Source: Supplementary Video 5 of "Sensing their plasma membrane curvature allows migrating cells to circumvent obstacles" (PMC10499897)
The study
The authors use HL-60 cells, a human line differentiated with DMSO into motile, neutrophil-like cells (dHL-60), to ask whether Snx33, a member of the BAR domain family of membrane-binding proteins, has a role in cell migration. They compare wild-type cells with Snx33 knockout (Snx33-/-) cells made by CRISPR/Cas9.

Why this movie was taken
It is the knockout half of a pair; Supplementary Video 4 shows a wild-type cell in the same way. A Snx33-/- cell carrying the membrane marker mCherry-CAAX is imaged by TIRF microscopy, which shows the membrane close to the glass. For live imaging, cells were plated on fibronectin-coated glass and stimulated with the chemoattractant fMLP (10 nM). Top panel: membrane marker, shown dark on a light background. Bottom panel: segmented leading edge in black, defined by the authors as the difference between two consecutive frames, kept only where the WAVE2 complex signal (not shown here) is also present. 11 frames, printed clock 0 to 50 s, about 5 s apart. Scale bar 10 µm.

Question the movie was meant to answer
What are the shape, spread area and leading edge of a migrating cell without Snx33, and how do they change over time?

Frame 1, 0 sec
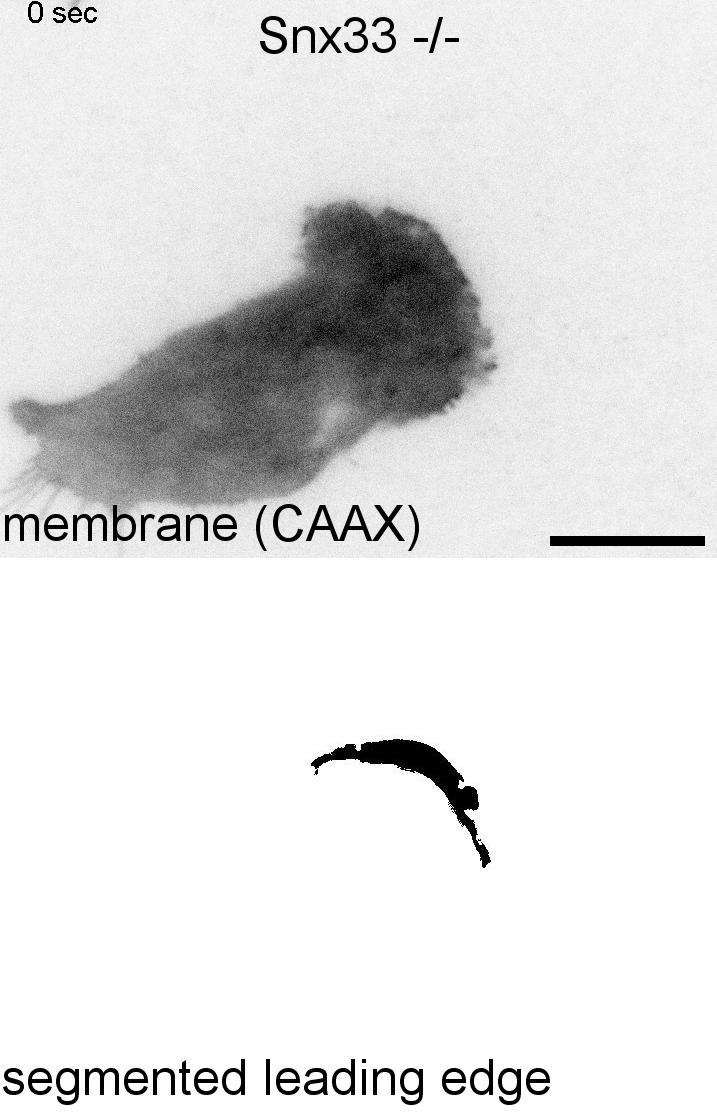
This is a neutrophil-like dHL-60 cell crawling on fibronectin under fMLP. In such cells, chemoattractant receptors activate Rac at the front, Rac activates the WAVE2 complex, and WAVE2 drives Arp2/3-branched actin that pushes out a thin lamellipodium. Myosin II contracts and pulls in the rear, while membrane tension limits how much edge can protrude [PMC4900667]; curvature-sensing proteins may do so too. Snx33, whose BAR domain binds curved membrane, could be one such regulator. Its loss here tests whether it shapes the front and the spread area.

The knockout cell is already polarized, so Snx33 is not needed to have a distinct front and back. It stretches roughly 30 µm from a broad, fan-like lamellipodium to a tapered rear, where thin retraction fibres still hold the glass. The CAAX signal is strongest at the front, probably because membrane there is closely apposed to the glass or ruffled; the paler patch behind it may be membrane lifted away. WAVE2-positive protrusion forms one nearly continuous arc, thickest over the crown of the fan and thinning toward both ends, including the outer flank, where the margin bears short spikes. The crown already stands at an angle to the rear body, so the cell is bent and may be turning to the crown's side. Whether this front is unusually wide needs the wild-type comparison.

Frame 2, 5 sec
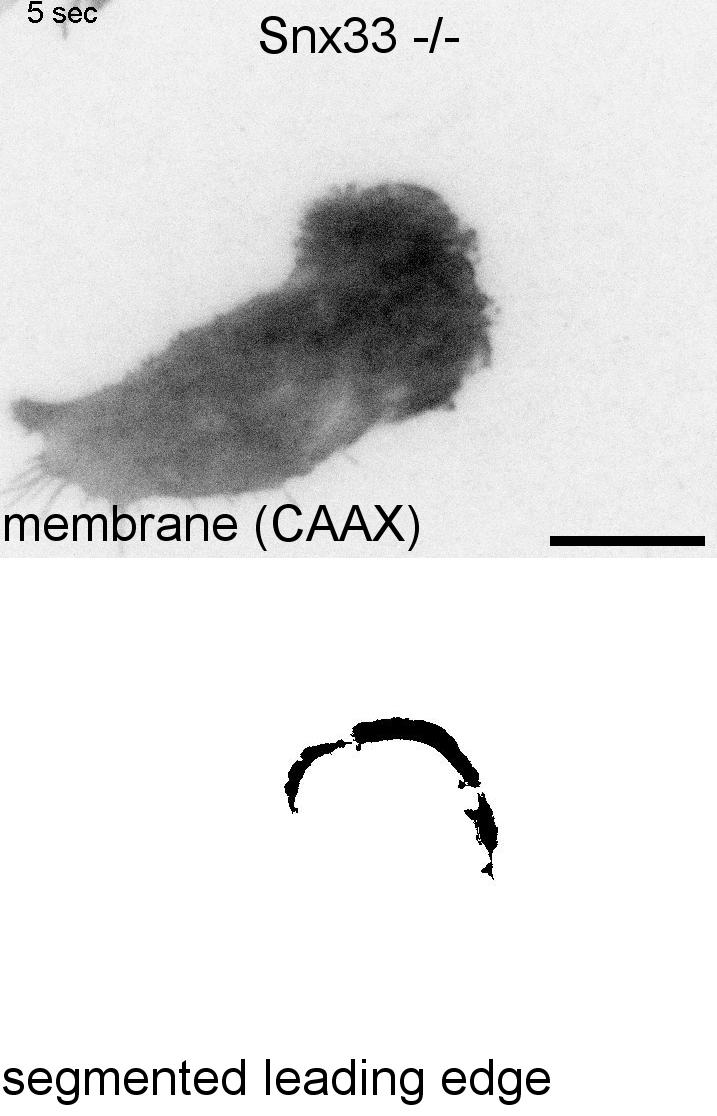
The knockout cell is steering its front away from the long axis of its body, which supports the earlier hint of a turn. Over 5 s the crown advances about 1.4 µm and the stretch between crown and outer shoulder nearly 2 µm, or 0.3-0.4 µm/s, while the tail tip and its fibres stay almost fixed. The cell is therefore extending its front before releasing its tail.

WAVE2-positive protrusion now also wraps round the inner shoulder of the fan, on the concave side of the bend toward which the cell is turning, so the active edge spans a longer arc (about 20 µm, up from 15). It is broken into a thick central stretch and two thinner flanking ones; the gaps may be brief local stalls in actin assembly, or places where WAVE2 fell below the mask threshold. On the opposite, outer side of the bend the lower body margin draws in by up to 0.9 µm, leaving fine fibres on the glass, probably through actomyosin contraction against remaining adhesions. Without Snx33 the cell can still redirect protrusion, but one interval cannot show whether this lateral spread is abnormal.

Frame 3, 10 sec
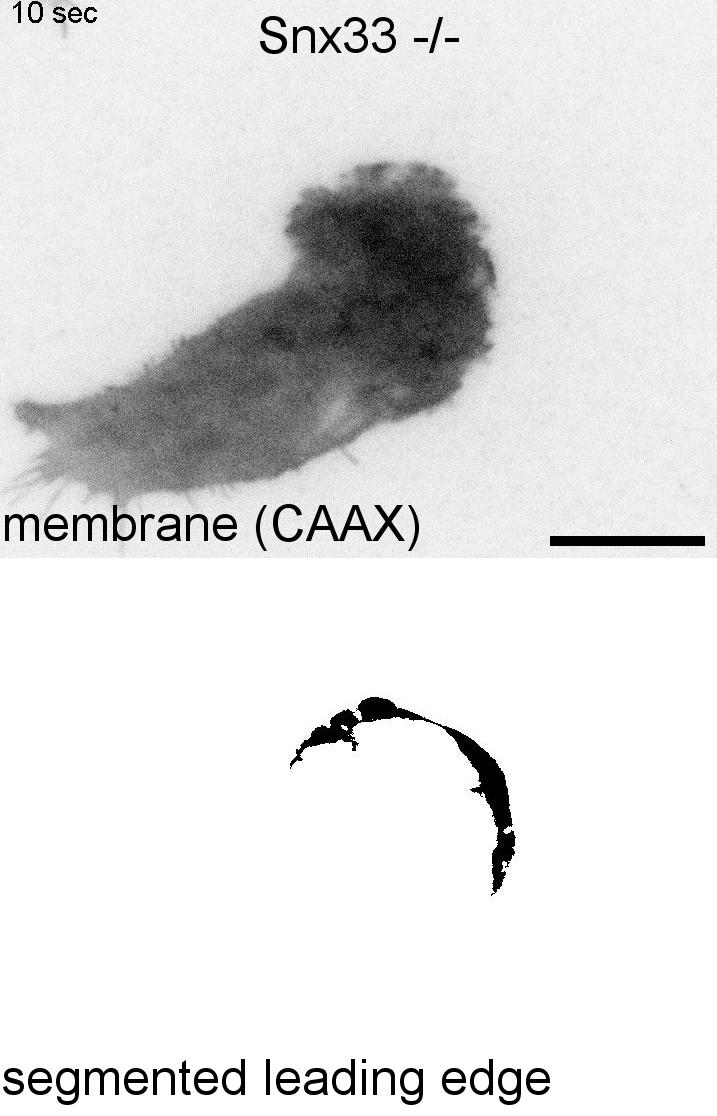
The knockout cell pushes its crown forward about 1.3 µm (roughly 0.25 µm/s), continuing the turn while its tail and retraction fibres stay anchored. The body therefore lengthens and spread area rises slightly, by about 2%, although the lower flank draws in a little. The new crown has weak, patchy CAAX signal, so this fresh lamellipodium is probably thin and only partly settled onto the glass. Along the outer flank of the bend, the spiky margin fills into a smoother edge, as expected if branched actin advances between the spikes.

Each mask so far lies mostly outside its own cell outline and matches ground gained by the next frame, so the previous thick central stretch corresponds to the advance seen here. The current mask thins to a thread between the crown and the outer shoulder while thickening on both sides of it. WAVE2-driven growth is probably shifting sideways, through local actin stalls or competing active zones. This could broaden the front, but attributing it to Snx33 loss needs the wild-type comparison.

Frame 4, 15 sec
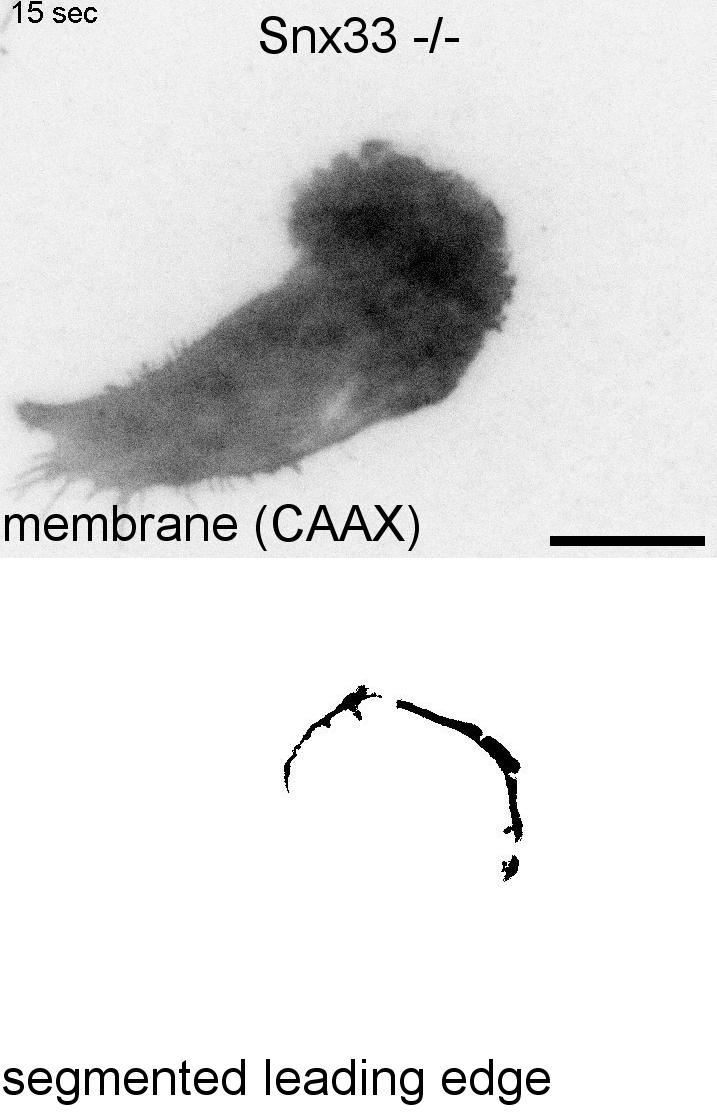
The knockout cell extends both shoulders of its front while the stretch between them barely moves, as the previous mask indicated. The crown-side bulge gains about 1.4 µm and the outer flank about 1.2 µm, so these active zones run near 0.25-0.3 µm/s and the fan widens. The paler crown now carries stronger CAAX signal, which fits the earlier idea that new lamellipodium settles onto the glass after it extends.

The tail tip stays anchored, but the rear body narrows slightly and its margin has begun to draw away from between the fibres, leaving more short fibres along both flanks. This suggests actomyosin is drawing in the sides before the rear detaches.

WAVE2-positive protrusion is now thinner and split by a gap near the crown, with its thickest part on the outer shoulder. The coming advance should be slower and biased to that side, away from the turn. Actin assembly may be easing as membrane tension rises, or adhesions may be catching up; neither is measured here. The active edge still spans a long arc, about 24 µm.

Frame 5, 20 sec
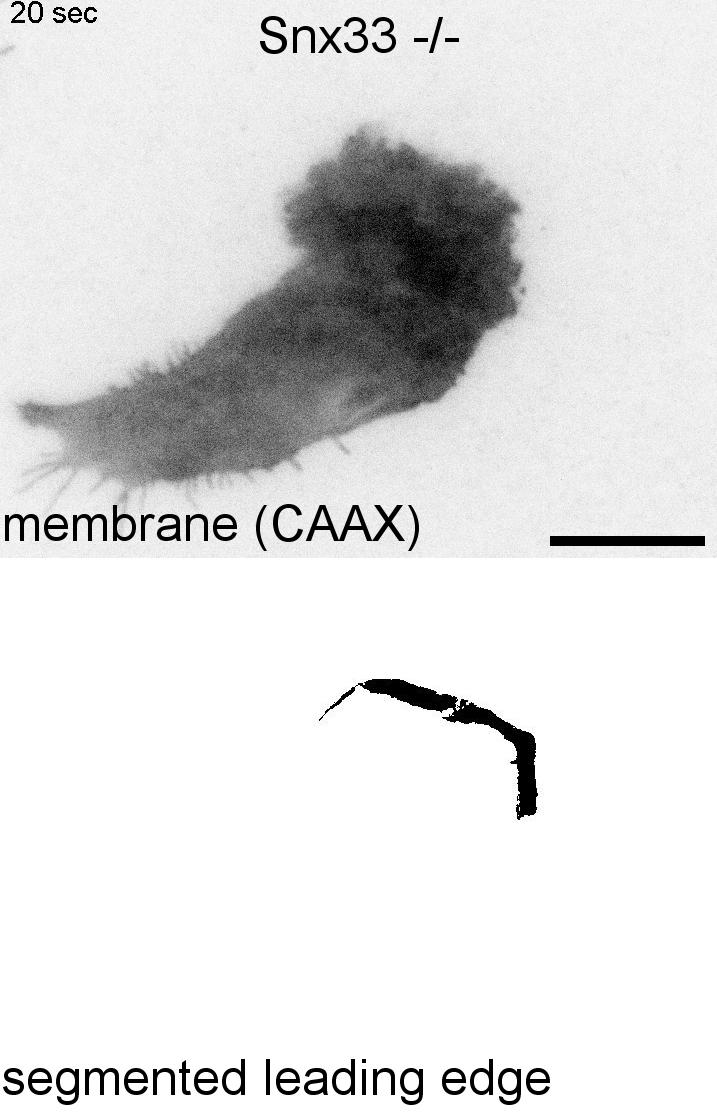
The knockout cell slows its advance, as the thin previous mask foretold: the crown gains about 0.9 µm and the outer shoulder about 1 µm (near 0.2 µm/s), while the inner flank gains about half that. Its front margin turns ragged and paler in CAAX signal, probably because actin pushes unevenly and new lamellipodium has not yet settled onto the glass.

Just behind the active front on the outer side, the margin draws in by a few tenths of a micrometre while the edge ahead of it grows, making a sharper shoulder. Actomyosin contraction or local loss of protrusion could explain this. At the rear the body margin withdraws by nearly 1 µm between the tail fibres, whose tips hold. Retraction of the rear therefore continues as the front slows.

The mask shown now is a thick, nearly continuous band from the crown round the outer shoulder, with only a thread on the inner flank, and its arc shortens from about 24 to 19 µm. It lies mostly outside the current outline, so it marks growth still to come. If that growth arrives, the cell is concentrating its front on the crown and outer side; the slowing itself leaves a tension brake possible.

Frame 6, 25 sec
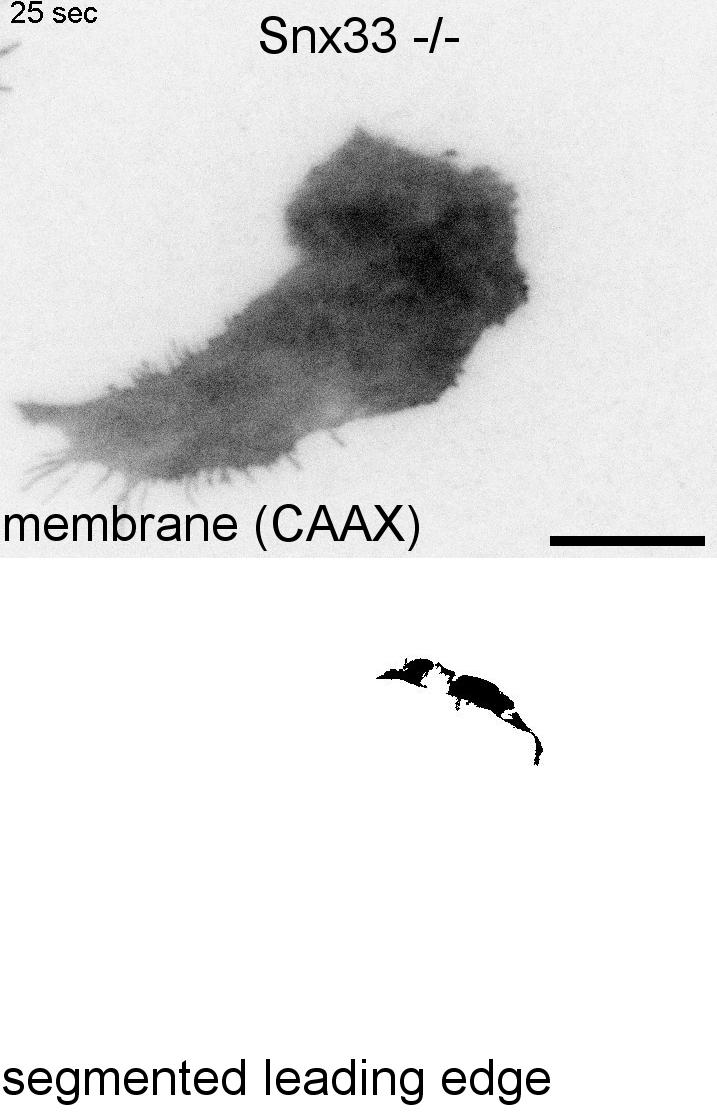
The knockout cell's front pauses: it gains only about 5 µm² of ground in this interval, against 17 to 24 µm² in each earlier one. The outer shoulder creeps forward by up to 0.6 µm in places, while the ragged lobes of the crown pull back by up to 0.6 µm and the margin there becomes straighter. Actin growth probably stalls and thin, unsettled lamellipodium is lost or folded in.

The rear does not pause. The lower rear flank draws in by up to 0.7 µm, exposing more of its fibres, and the body margin keeps withdrawing between tail fibres whose tips hold. Spread area therefore dips by about 2%, which shows that contraction and protrusion are not tightly locked over 5 s. A tension brake, loss of Rac or WAVE2 activity, or slipping adhesions could each cause such a stall.

The band masked at the previous time is still mostly unfilled, and the current mask, a shorter broken arc of about 14 µm, lies wholly outside the cell. The mask sequence has therefore run ahead of the membrane, probably because this pause left no segmented growth, so it cannot report WAVE2 activity during the stall.

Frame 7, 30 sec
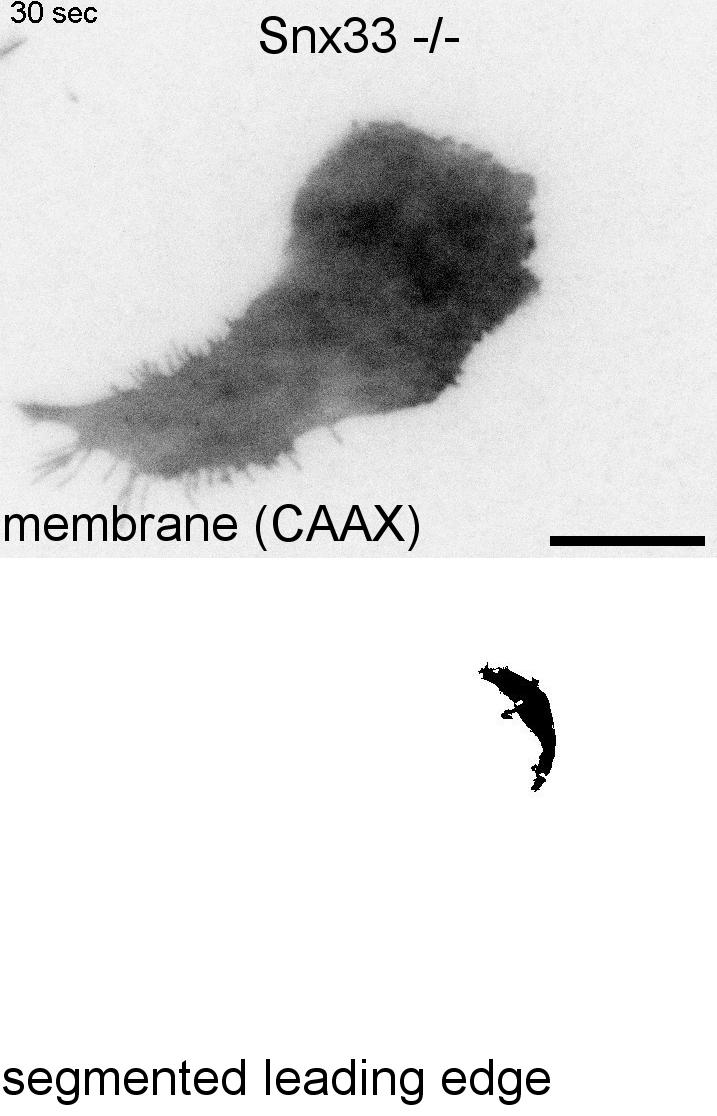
The knockout cell resumes advance along a broad front: the outer flank, the outer shoulder and the crown each gain about 1 to 1.3 µm (0.2-0.25 µm/s). About 21 µm² is covered, as much as before the stall, so the pause at 25 s was short. The outer margin is serrated, probably because actin growth varies from spot to spot. The inner flank draws in by about 0.4 µm at its bulge and straightens, so the front shifts toward the crown and outer side rather than widening. The rear body withdraws further between its fibres, whose tips still hold, and the body remains bent.

The ground gained here matches the thick band masked two frames earlier, so that band was WAVE2-positive growth delayed by the stall. The mask shown now is one thick, mostly continuous crescent of about 10 µm round the outer shoulder and lies almost wholly outside the cell. It suggests a narrower active front, but describes growth that has not yet happened. Competition for Rac and WAVE2, as proposed in neutrophil-like cells [PMC10553818], or contractility suppressing the other edges could focus it this way; neither is measured.

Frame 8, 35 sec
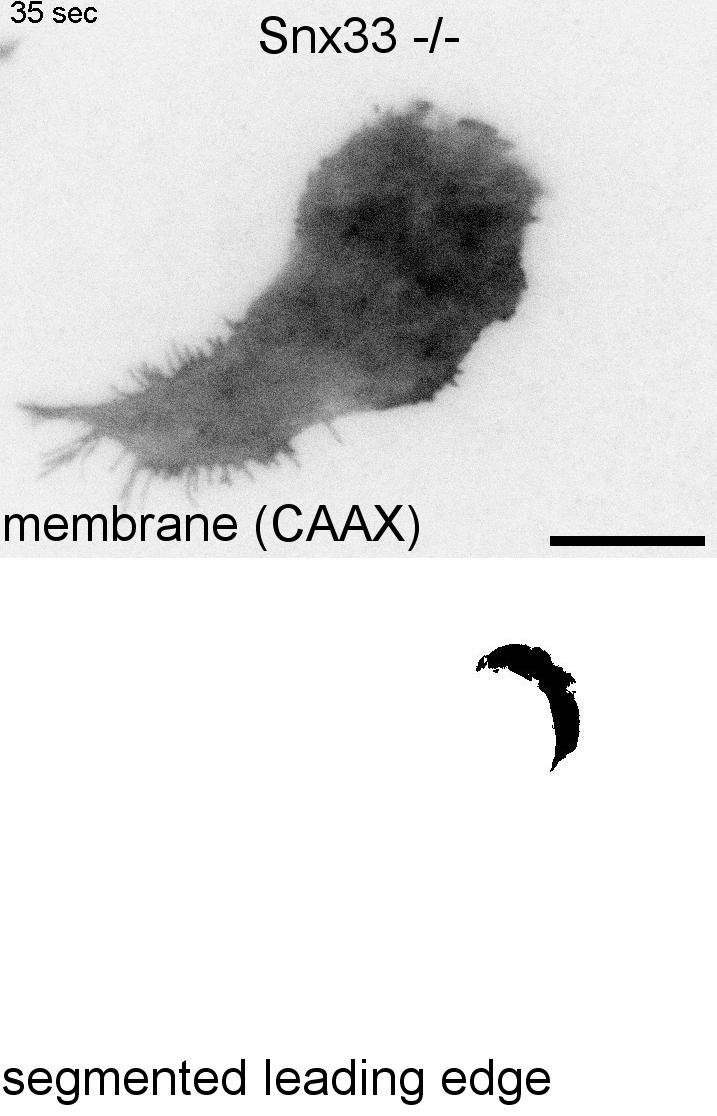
The knockout cell now drives its front along the stretch between crown and outer shoulder, gaining about 1.5 to 1.8 µm there (0.3-0.35 µm/s). The new margin is pale and broken into small CAAX-rich patches, so fresh lamellipodium probably touches the glass only in spots. The lower part of the outer flank pulls back by up to 0.8 µm, and the inner flank draws in by up to 0.5 µm, narrowing the front's footprint. Actomyosin contraction or membrane lifting out of the TIRF zone could explain either.

At the rear, the narrow tail end thins further and the body margin between the fibres keeps withdrawing, about 4 µm in all since the start. The fibre tips hold, so the cell is pulling its body out of the tail before the adhesions release. In mouse neutrophils, RhoA and myosin drive such rear retraction [PMC3808352]; myosin is not seen here.

This advance fills the broken arc masked two frames earlier. The present mask stays one continuous crescent, more evenly thick and about as long (10-11 µm), but it too lies beyond the visible membrane, so the active front has stopped narrowing in that sequence.

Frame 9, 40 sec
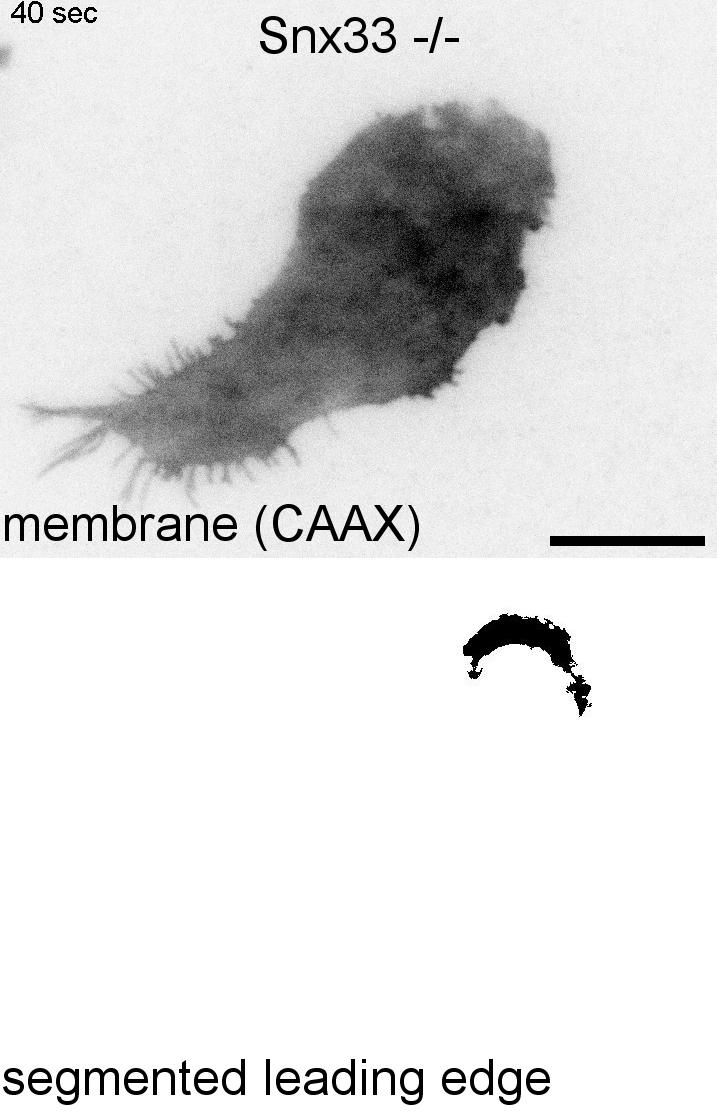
The knockout cell pushes its front forward between crown and outer shoulder, gaining roughly 1 to 1.6 µm and at most 2 µm (0.2-0.4 µm/s), and turning the ragged rim into a fuller, rounded lobe. Much of the patchy margin is now continuous in CAAX signal, which fits new lamellipodium settling onto the glass. The lobe overhangs the outer flank, which gains nothing below it, while the crown's inner side draws in slightly and smooths.

At the rear, the body margin has nearly stopped withdrawing after its earlier steady retreat. The remaining tail instead narrows to under 1 µm, so the last sheet of membrane becomes a clear fork of fibres whose tips still hold. Actomyosin contraction has probably pulled the rear in while these adhesions persist.

The lobe's growth fills the crescent masked at 30 s, so the masks still run two frames ahead. The crescent shown now, about 11 µm long, lies in front of the lobe and breaks into fragments along the outer side. Without Snx33, protrusion has become focused on part of the front within seconds; whether the front is unusually large needs the wild-type comparison.

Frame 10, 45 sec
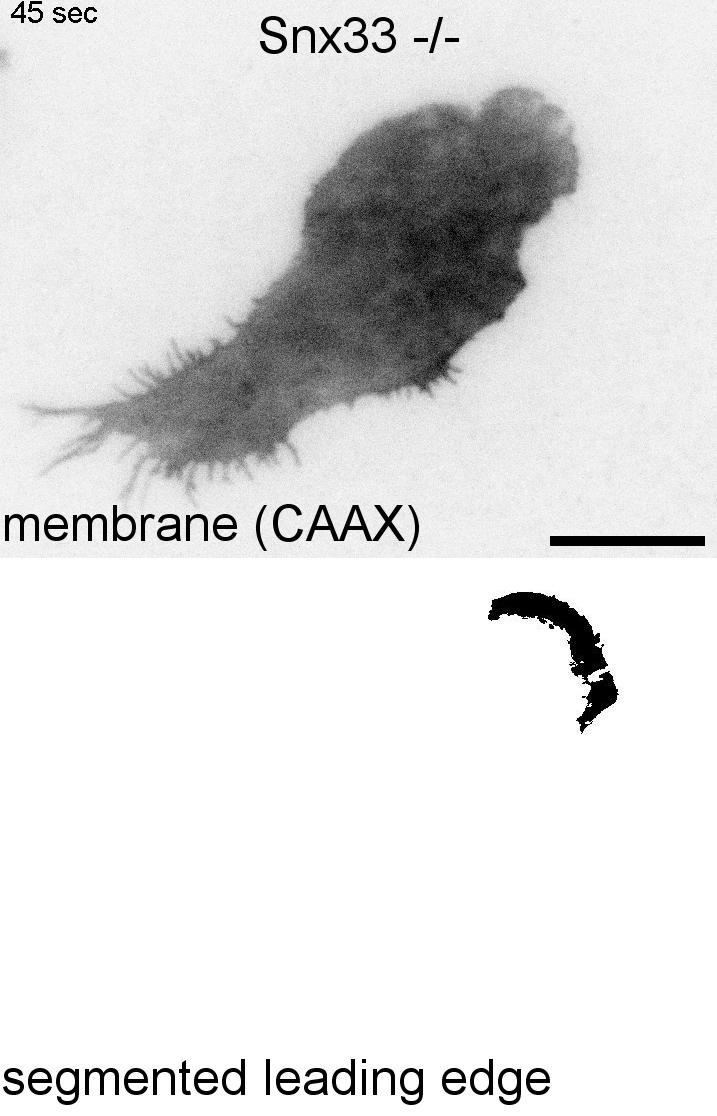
The knockout cell now protrudes from one discrete lobe, not the whole crown: the lobe gains about 1.6 to 2.1 µm (0.3-0.4 µm/s) toward the outer side of the crown, while the neighbouring crown stays still or slips back slightly, leaving a cleft between them. Local WAVE2-driven branching probably sustains one active zone as the adjoining edge stalls. The lobe's tip is pale in CAAX signal, as expected of thin lamellipodium not yet settled.

Behind it, the outer and lower flanks draw in by about 0.4 to 0.6 µm, exposing short fibres, and the inner flank draws in by a similar amount, so contraction against residual adhesions probably continues on both sides. The tail holds without further clear withdrawal.

The lobe's new ground fills the crescent masked at 35 s, supporting the view that masks lead the membrane by two frames. The mask shown now thickens down the outer side, its arc lengthening from about 11 to 13 µm. Because it lies wholly ahead of the cell, it cannot be read as the edge active at this moment.

